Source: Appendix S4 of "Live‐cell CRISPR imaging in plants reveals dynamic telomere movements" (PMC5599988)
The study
The authors fuse catalytically inactive Cas9 (dCas9) to fluorescent proteins and use a guide RNA against the telomere repeat to label telomeres in living Nicotiana benthamiana leaf cells. The constructs are expressed transiently by Agrobacterium infiltration, and leaves are imaged 2–4 days later.

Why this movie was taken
It is the time-lapse of labelled telomeres in a live interphase nucleus. Red is Sp-dCas9-mRuby2 with the telomere guide RNA; this label also gives a weak non-specific background in the nucleus, particularly the nucleolus. Green is pUL50-GFP, a viral protein that marks the nuclear envelope. Single panel, confocal z-stacks. The text gives 1-min intervals for a total of 30 min; the file has 29 frames and no printed clock. Scale bar 2 µm. A colour bar marked "Time" is in the lower right corner; its use is not explained.

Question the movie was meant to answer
How do the positions of telomeres in a living interphase nucleus compare over time, relative to each other and to the nuclear envelope?

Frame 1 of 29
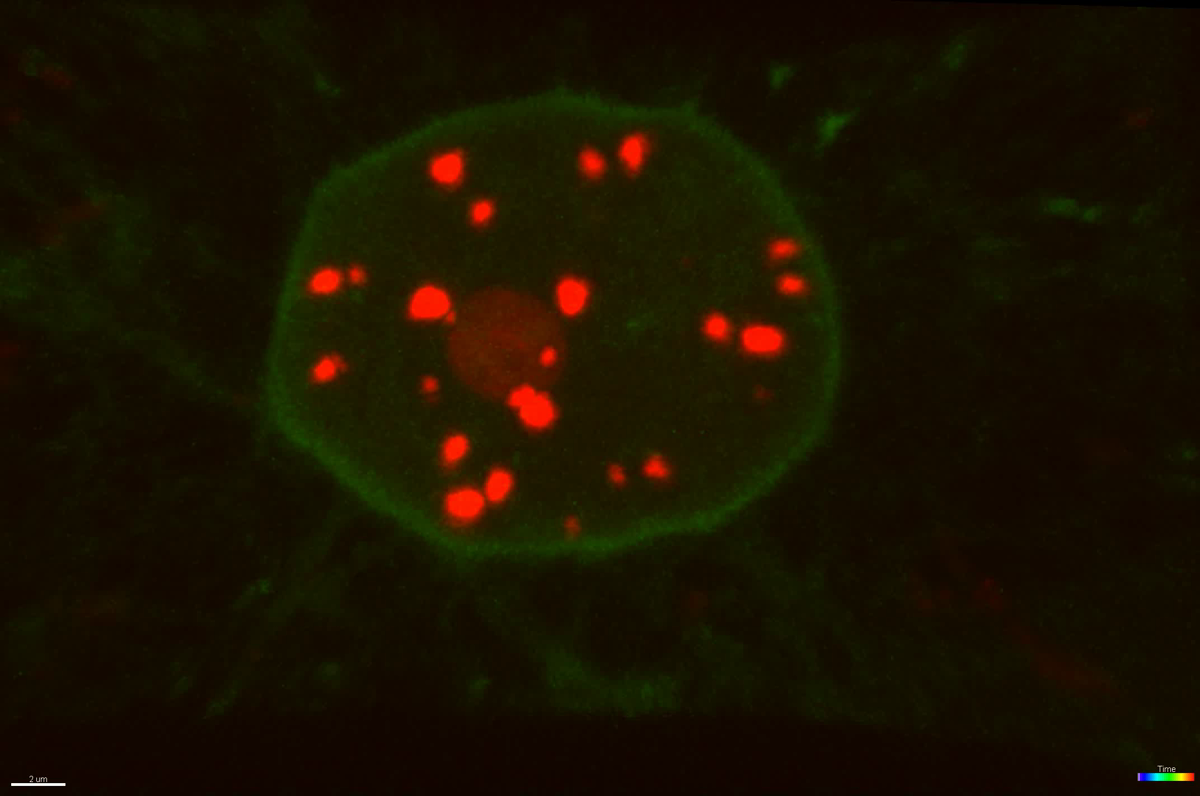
This interphase leaf nucleus carries its chromosomes as decondensed chromatin, with each chromosome end capped by arrays of the telomere repeat. The guide RNA brings many dCas9-mRuby2 molecules to each array without cutting it, so a telomere shows as a bright focus, while pUL50-GFP outlines the nuclear envelope. The nucleus is roughly 20 µm across and its envelope is continuous, which fits interphase. The round body with diffuse mRuby2 is the nucleolus, where the label is non-specific rather than telomeric.

About two dozen foci are resolved. *N. benthamiana* has 38 chromosomes, so an unreplicated diploid nucleus has 76 ends; some foci are therefore probably several telomeres lying together, and others may be too weak to detect. Differences in focus size and brightness could reflect clustering, array length or dCas9 occupancy. Telomeres are spread through the nucleus: several lie near the envelope, many in pairs, and a few large ones adjoin the nucleolus. If the stack is projected, a seemingly internal or nucleolar telomere could instead lie above or below, even against the envelope.

The experiment asks whether telomeres hold their places, wander locally within constrained chromatin, or move together as the whole nucleus shifts. One frame cannot distinguish these; the neighbouring foci and envelope provide the reference.

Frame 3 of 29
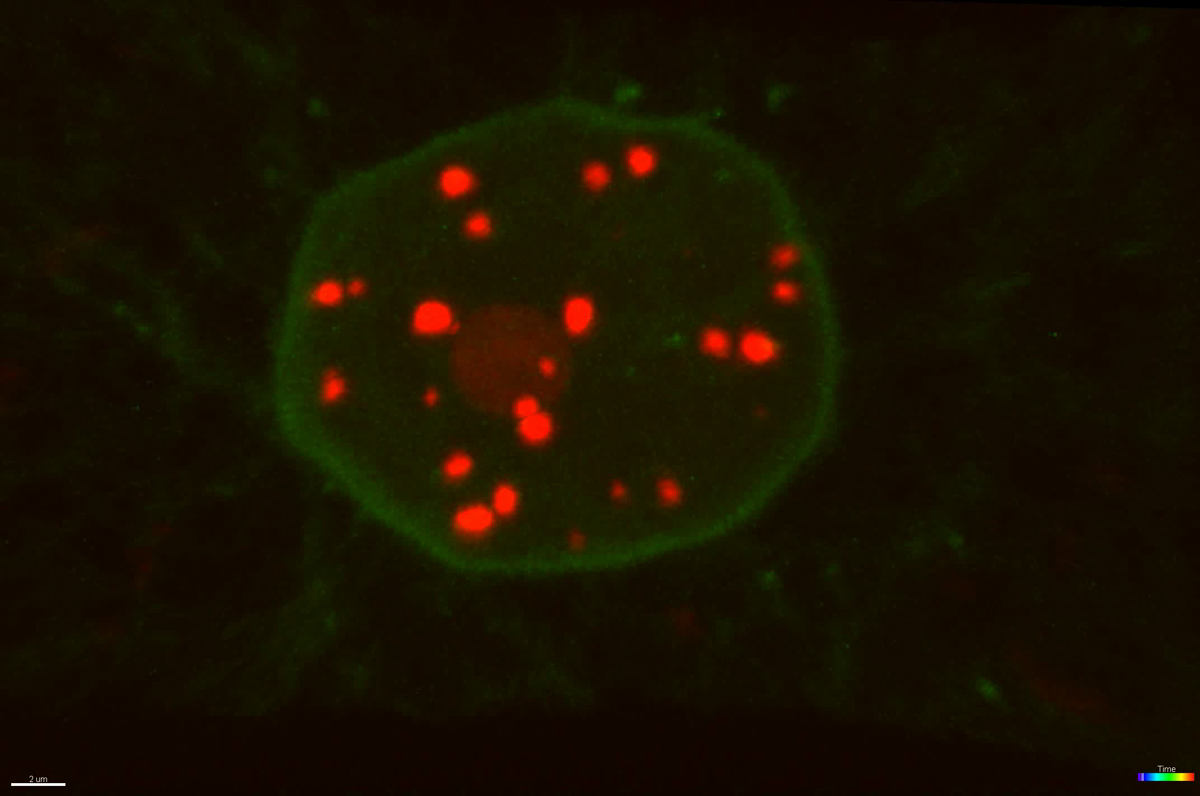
Over about two minutes the nucleus mainly moves as a unit, while telomeres shift slightly within it. Envelope, nucleolus and nearly all telomeres drift one way, then back past their starting place, ending roughly 0.5 µm away. The outer edge of the labelled cytoplasm does not visibly follow, so the nucleus probably moves within its cell. In Arabidopsis leaves and roots, envelope bridges recruit myosin XI-i, which moves and elongates nuclei [PMC4765795]; a similar pull is possible here. The slightly changed envelope contour suggests that the nucleus also deforms.

With the shared shift discounted, telomeres keep their neighbours but not exact spacings. One pair near the envelope closes from about 2.0 to 1.6 µm, and another on the opposite side of the nucleus opens from about 1.5 to 1.9 µm. The joined foci at the nucleolus overlap more, then resolve into two, supporting the earlier idea that some foci hold several telomeres. This fits thermal jiggling of tethered chromatin, but tilt of the nucleus could change apparent spacings too.

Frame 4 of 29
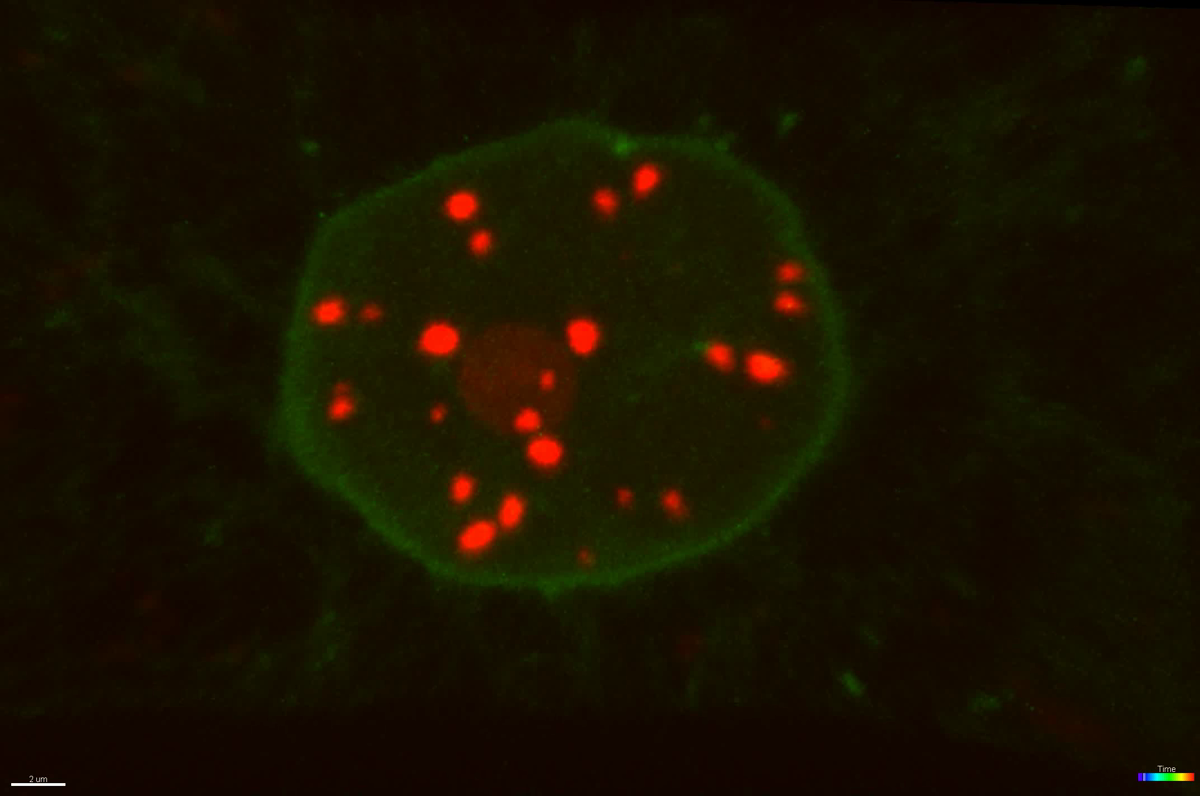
The nucleus shifts almost as one body again, by about 0.7 µm in a minute: envelope, nucleolus and telomeres travel the same way. Some faint patches in the cytoplasm appear to shift similarly, but the outer edge of the labelled cytoplasm stays within about 0.2 µm. A drift of stage or tissue should carry that edge too, so the nucleus is more probably moved within the cell, along with some of the cytoplasm around it.

Beneath that shared shift, individual telomeres move a few tenths of a micrometre and keep their neighbours. The two foci at the nucleolar edge separate from about 0.9 to 1.4 µm, the larger moving away from the nucleolus and the smaller slightly over it. One pair near the envelope opens from about 1.0 to 1.5 µm, while another closes slightly, and an elongated focus near the envelope resolves into a bright and a dim part. The authors' 3D tracking of this nucleus (Appendix S6) places the larger nucleolar partner in front of the smaller. A slight roll would therefore part them in projection without any movement through the chromatin. Local chromatin motion could add to this, and one step cannot separate the two.

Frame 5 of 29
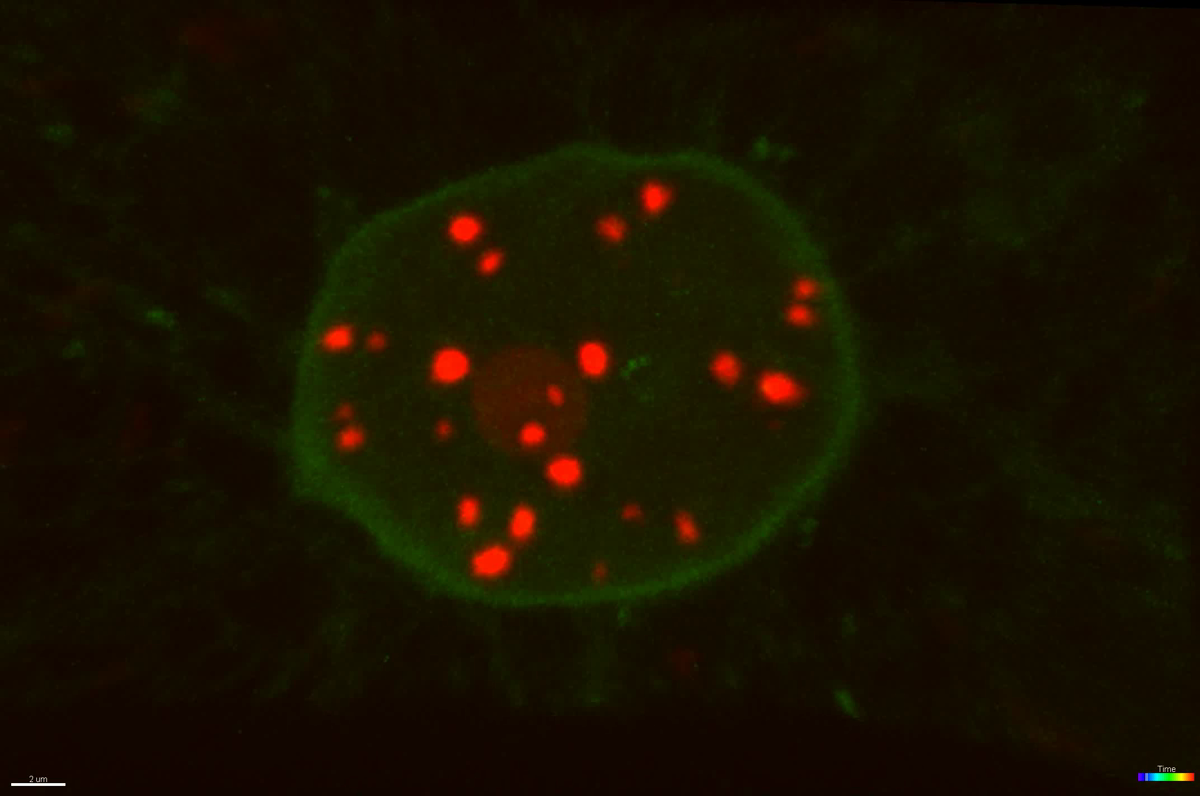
The nucleus keeps travelling in the same direction as in the last interval, by about 0.8 µm. Telomeres on opposite flanks move by unequal amounts, in a pattern that fits an in-plane turn of about one degree. The envelope and nucleolus move with the telomeres. GFP-bright patches outside broadly follow but not in step, and the outer edge of the labelled cytoplasm hardly moves, so cytoplasmic movement or a force on the nucleus is likelier than drift of the tissue.

Within this shared motion, telomeres still hold their neighbourhoods. The two foci at the nucleolar edge separate further, from about 1.4 to 1.9 µm: the smaller now lies more fully over the nucleolus, while the larger slides along outside it. Another pair, facing the opposite envelope, opens from about 1.8 to 2.1 µm, whereas a pair elsewhere stays near 1.5 µm and only swivels. The nucleolar pair has parted in the same direction for two minutes. Because its members lie at different depths, a continuing slow roll explains this at least as well as loosely linked chromatin. The mixed changes argue against general swelling of the nucleus.

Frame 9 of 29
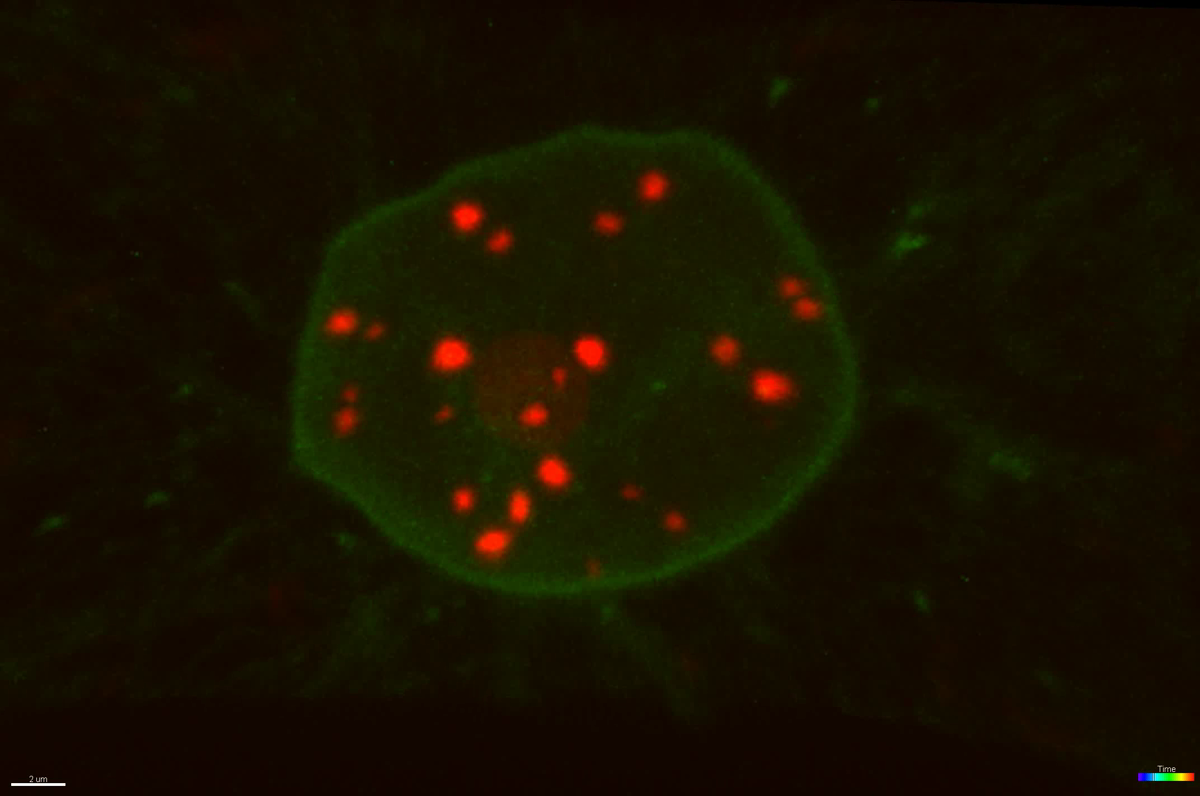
The nucleus stays almost in place for about two minutes, then shifts by 0.2 and 0.4 µm with its nucleolus, and its telomeres change spacing in a way that suggests it is also rolling slightly. GFP-bright patches in the surrounding cytoplasm rearrange throughout, so the cytoplasm is active even while the nucleus is still. The envelope becomes slightly more angular, perhaps pulled or pressed by that cytoplasm.

The larger telomere focus at the nucleolar edge keeps leaving its former partner (about 1.9 to 2.2 µm). It approaches another focus nearer the envelope, from about 2.5 to 1.6 µm, then backs off to about 1.8 µm without joining it.

Two pairs near the envelope hold their spacing, about 1.0 and 1.5 µm, but swivel; another pair swivels the opposite way. An in-plane turn cannot do this, since it would swivel every pair alike. A small roll can, if the members of these pairs lie at different depths, and it would also part the nucleolar pair. Local wandering of tethered chromatin could add to it. Every major focus still keeps its neighbourhood.

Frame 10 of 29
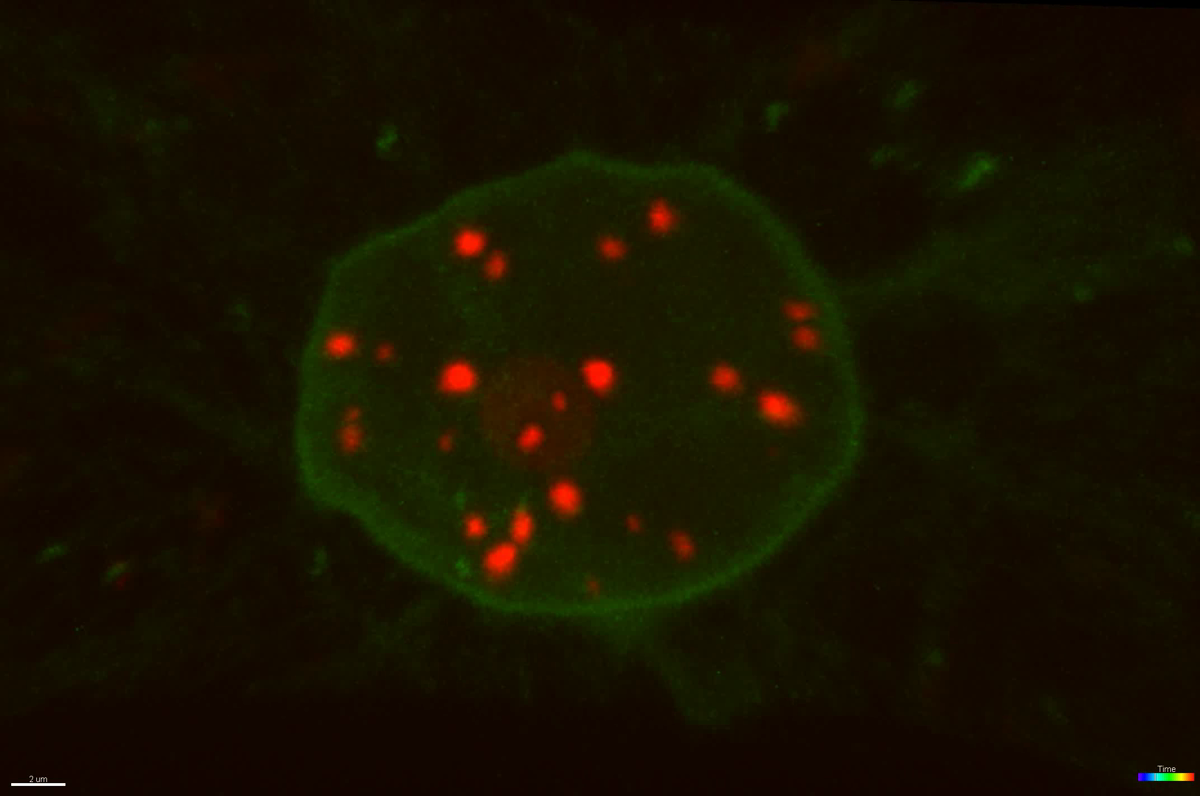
The nucleus moves about 0.9 µm in this minute, its largest one-minute shift so far, and carries envelope, nucleolus and telomeres together. At least two GFP-bright patches outside shift by a similar amount, but the outer edge of the labelled cytoplasm does not move that way. The nucleus and nearby cytoplasm are therefore probably carried together inside a cell that stays put, rather than by stage or tissue drift. The cytoplasm beside the nucleus changes shape and one corner of the envelope flattens into a shallow dent, suggesting local deformation as well.

Within this shared motion, telomeres make only small, mixed moves. The larger focus beside the nucleolus separates further from its former partner, from about 2.2 to 2.5 µm, and stays about 1.9 µm from the focus it had approached. Near the envelope, one pair opens from about 1.3 to 1.6 µm, another closes from about 1.7 to 1.4 µm, and a third swivels about 25° at nearly constant spacing. Chromatin probably holds telomeres in their neighbourhoods without fixing them rigidly, although part of these changes could be tilt: the nucleolar partners lie at different depths, so their separation does not by itself show movement through chromatin.

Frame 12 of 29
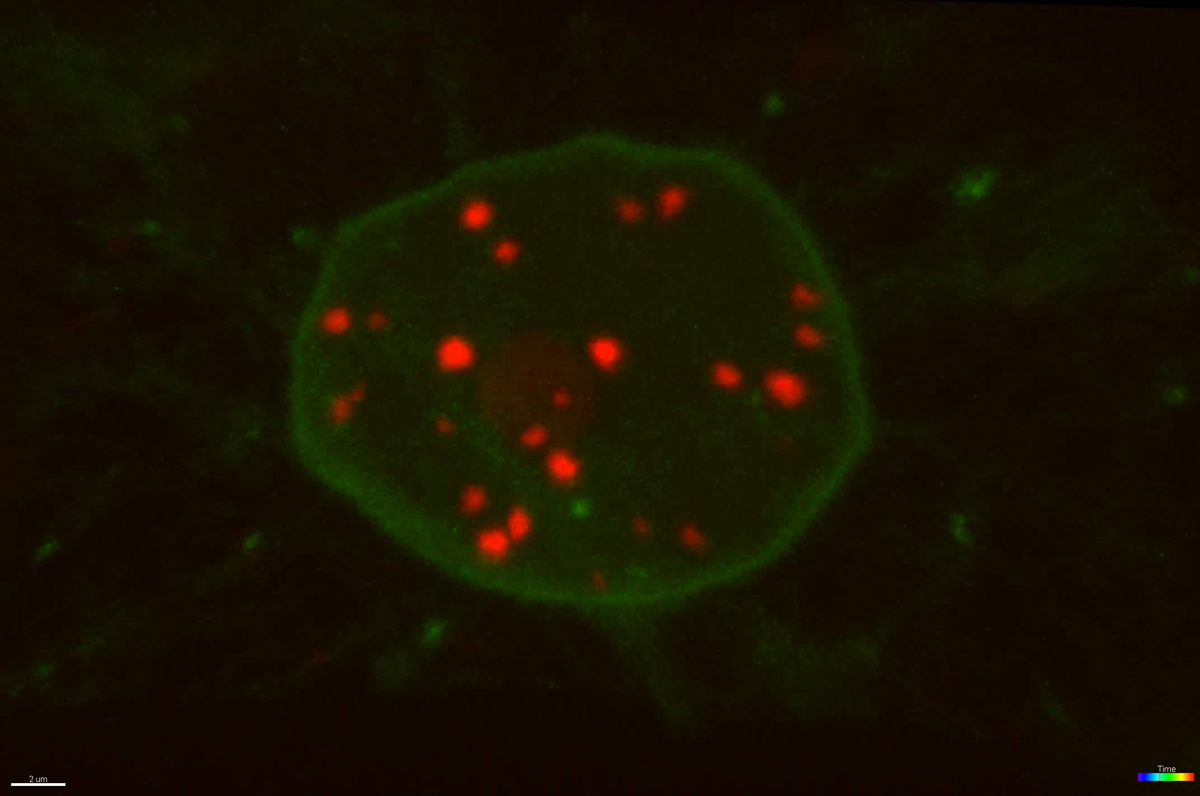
The nucleus probably rolls slightly during these two minutes as well as shifting. About a third of the telomeres, and the nucleolus, travel 0.9–1.4 µm in one direction, others about half as far, and roughly another third barely move, including both foci over the nucleolus. Most laggards lag in both minutes and are scattered through the nucleus. That pattern fits telomeres at different depths on a turning body better than random jiggling, although chromatin shear is possible.

Tilt can also produce mixed pair changes. Three pairs show them: two near the envelope open from about 1.0 to 1.5 µm and 1.3 to 1.7 µm, and another closes from 2.1 to 1.6 µm. The former nucleolar partners also reverse, from about 2.5 through 2.0 to 1.6 µm, mainly because the smaller returns to the nucleolar edge, so their separation was not lasting.

The envelope dent largely relaxes. The GFP-bright patch now over the nucleus probably lies in cytoplasm above or below it.

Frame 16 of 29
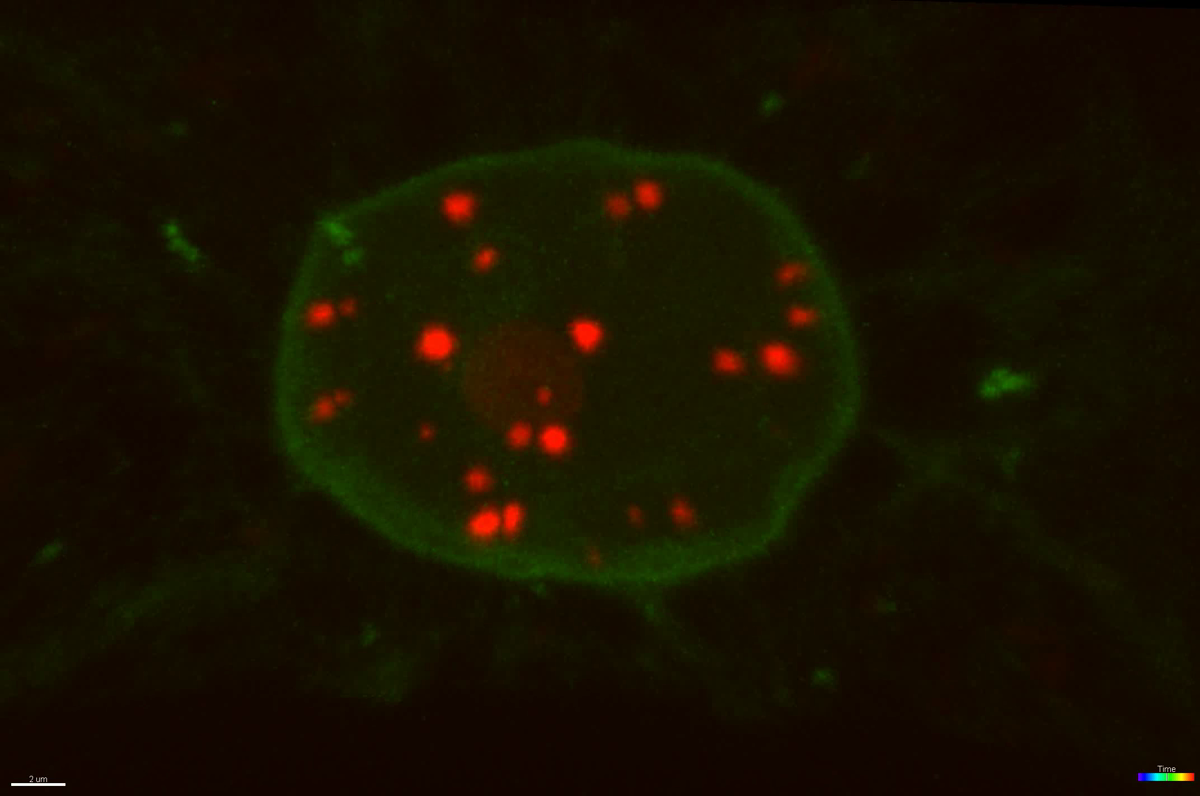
The nucleus turns and changes shape in these four minutes, carrying its telomeres with it. It moves only 0.1–0.3 µm a minute, about 0.6 µm in all, mostly in the last two minutes. Two GFP-bright patches in the cytoplasm end within about 0.2 µm of where they began, so stage drift explains little here and a force within the cell is more likely. Other patches come and go, two of them now at a corner of the envelope.

Telomeres on opposite flanks move unequally, fitting an in-plane turn of 2–3°. The envelope also narrows on its short axis, by nearly 1 µm, with a broader rim on one side, as expected from tilt, squeezing or both.

Larger local changes build gradually. The nucleolar partners swivel nearly 40° and end about 1.3 µm apart; near the envelope, one pair opens from 1.7 to 2.2 µm and another closes from 1.6 to 1.2 µm. The smaller partner lags again, supporting tilt, though chromatin wandering may add to it. All major telomere foci keep their neighbourhoods.

In the last minute nearly all foci and the nucleolus brighten together by roughly 15–25%. That points to a changed detection setting, not to more dCas9 binding at telomeres.

